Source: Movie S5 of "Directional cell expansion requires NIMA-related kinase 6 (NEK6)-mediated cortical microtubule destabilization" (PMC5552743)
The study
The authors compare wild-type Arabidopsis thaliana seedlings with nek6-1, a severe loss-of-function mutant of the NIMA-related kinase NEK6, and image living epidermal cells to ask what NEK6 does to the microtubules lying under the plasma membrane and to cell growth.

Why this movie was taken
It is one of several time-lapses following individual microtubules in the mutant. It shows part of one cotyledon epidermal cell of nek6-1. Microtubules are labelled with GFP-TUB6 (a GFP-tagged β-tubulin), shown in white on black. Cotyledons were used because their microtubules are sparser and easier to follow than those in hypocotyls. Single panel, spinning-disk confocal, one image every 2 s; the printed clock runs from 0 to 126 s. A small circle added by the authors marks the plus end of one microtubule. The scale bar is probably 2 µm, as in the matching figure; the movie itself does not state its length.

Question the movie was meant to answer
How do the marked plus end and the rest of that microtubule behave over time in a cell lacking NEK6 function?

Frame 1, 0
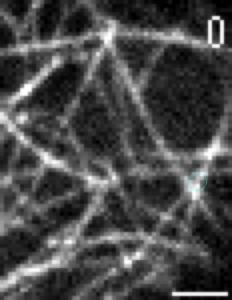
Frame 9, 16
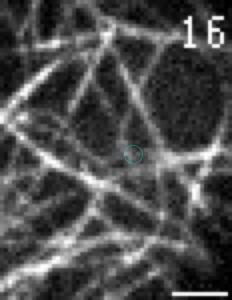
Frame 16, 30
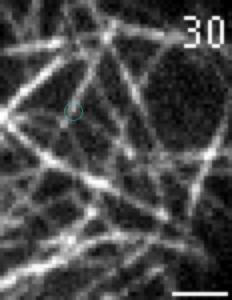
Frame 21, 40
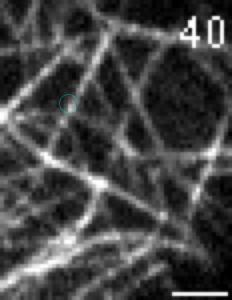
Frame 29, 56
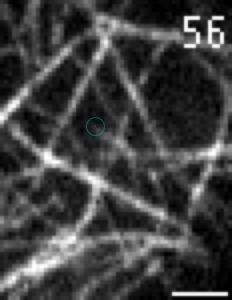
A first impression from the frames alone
A cortical strand swings sideways about a fixed foot in a nek6-1 cell. Seen: a slanted strand shifts across the gap over about 16 s and ends nearly upright, while its lower part stays near the same crossing and neighbouring bundles hold position. Known: cortical microtubules are normally held along their length to the membrane, so sideways sweeps of this size are not routine. Inference: a stretch is detached or weakly attached and is pushed by streaming, motors or stored bending. Whether it is the body of the marked microtubule is uncertain. One strand fading while another appears could imitate a swing.

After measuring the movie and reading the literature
A loose microtubule swings about a fixed crossing
In one plant cell lacking the kinase NEK6, the marked microtubule really does swing sideways by about 54 degrees in 16 seconds around a nearly fixed crossing, but this is the detached microtubule that the authors traced in their own figure and published the movie to show.

Cortical microtubules in plant cells lie against the plasma membrane and are usually held along their length. The first reader saw a strand swing sideways in a nek6-1 cotyledon cell and asked whether it was detached and whether it belonged to the marked microtubule.

Two tests could not be done. The movie has no membrane marker or depth, so release from the membrane is inferred. Wild type could not be compared: movie S1 is too dense, and my automatic detector missed the known swing.

The swing is real, in one strand of one cell. A scan around the lower crossing finds its tilt falling steadily from 45 degrees right of vertical to 9 degrees left in 16 s. It then halts near 15 degrees left until at least 58 s. Brightness passes in order through the intermediate directions, so one strand fading while another grows is a poor account. Of 23 other ridges followed in the same frames, none turned by more than 30 degrees. The foot shifts only about 0.16 um and frame drift is at most 0.05 px. Against this, the trace was kept for only 20 of 25 pivot choices and was lost beyond 34 px, where bright static bundles capture it.

The strand is very probably the body of the marked microtubule. The authors' circle turns with it about the same crossing. Figure 3c, made from this movie, traces this strand in blue: slanted at 0 s, upright at 16 s, continuing below the crossing. Figure and circle disagree by roughly 25 px on the tip at 16 s. The best explanation is partial detachment, with the outer stretch loose and a part near the crossing held. What pushes it is untested.

None of this is new. The supplement titles the movie as a detached and distorted microtubule, the Methods score detachment by 'lateral swinging movement', and the text describes ends leaving the cortex and moving laterally, and microtubules trapped at crossovers. The paper also gives the control the first reader wanted: detachment is equally frequent in wild type and mutant, but lasts longer in the mutant (38.7 against 28.4 s). Swinging alone is therefore not specific to the mutant. An independent paper describes such swinging in wild-type Arabidopsis (PMC4715342), and related waving occurs in clasp-1 (PMC5997327).

By eye, similar bending or waving appears in 2 of 5 other movies opened, S3 and S4; S2 was not viewed. Only the angle curve of one filament is unplotted. Correctly seen, already explained, low interest.

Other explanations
1) One strand fades while another appears: against, brightness passes in order through the intermediate rays; about 2%.
2) Stage drift, cell movement or focus change: against, shift at most 0.05 px and 0 of 23 other ridges swing; under 1%.
3) The strand slides sideways while still attached, or zippers: a growing diagonal bundle reaches the foot during the swing, but the strand crosses an open gap; about 4%. Zippering could explain its later halt, untested.
4) It is not the marked microtubule: against, Fig. 3c and the co-rotating circle; about 4%.
5) Source of force: streaming, motors or polymerisation-driven bending cannot be told apart here.

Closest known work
Nearest: PMC5552743 (source, opened): same event, movie and reading. Left as new: only the measured angle curve of one strand.
PMC4715342 (opened): wild-type Arabidopsis, Fig. 4a text describes 'partial detachment and swinging of the growing end as it grows across other MTs'. Same kind of event; different genotype.
PMC5997327 (opened): untethered endoplasmic microtubules in clasp-1 swing and wave; cites partly detached cortical microtubules in clasp-1 cotyledons. Different microtubule class, tissue and mutant.
PMC13714603 (opened by word search): no match for detach, waving, distort or bending.
The source's ref. 28 (clasp) was not opened.

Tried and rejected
Automatic sweep search in S5, S4 and wild-type S1 with time-shuffled nulls: it scored the known swing at 0.28 or less against null maxima of 0.96-1.09, so it failed its positive control. Its S4 scores (top 1.43, nulls to 1.25) and S1 scores (top 1.67, nulls to 2.13) are therefore not used either way. An earlier, heavier run returned nothing. Visual scan of S1: too dense to judge single swings. Row peaks at y=170-185: ambiguous early on, replaced by the radial scan.

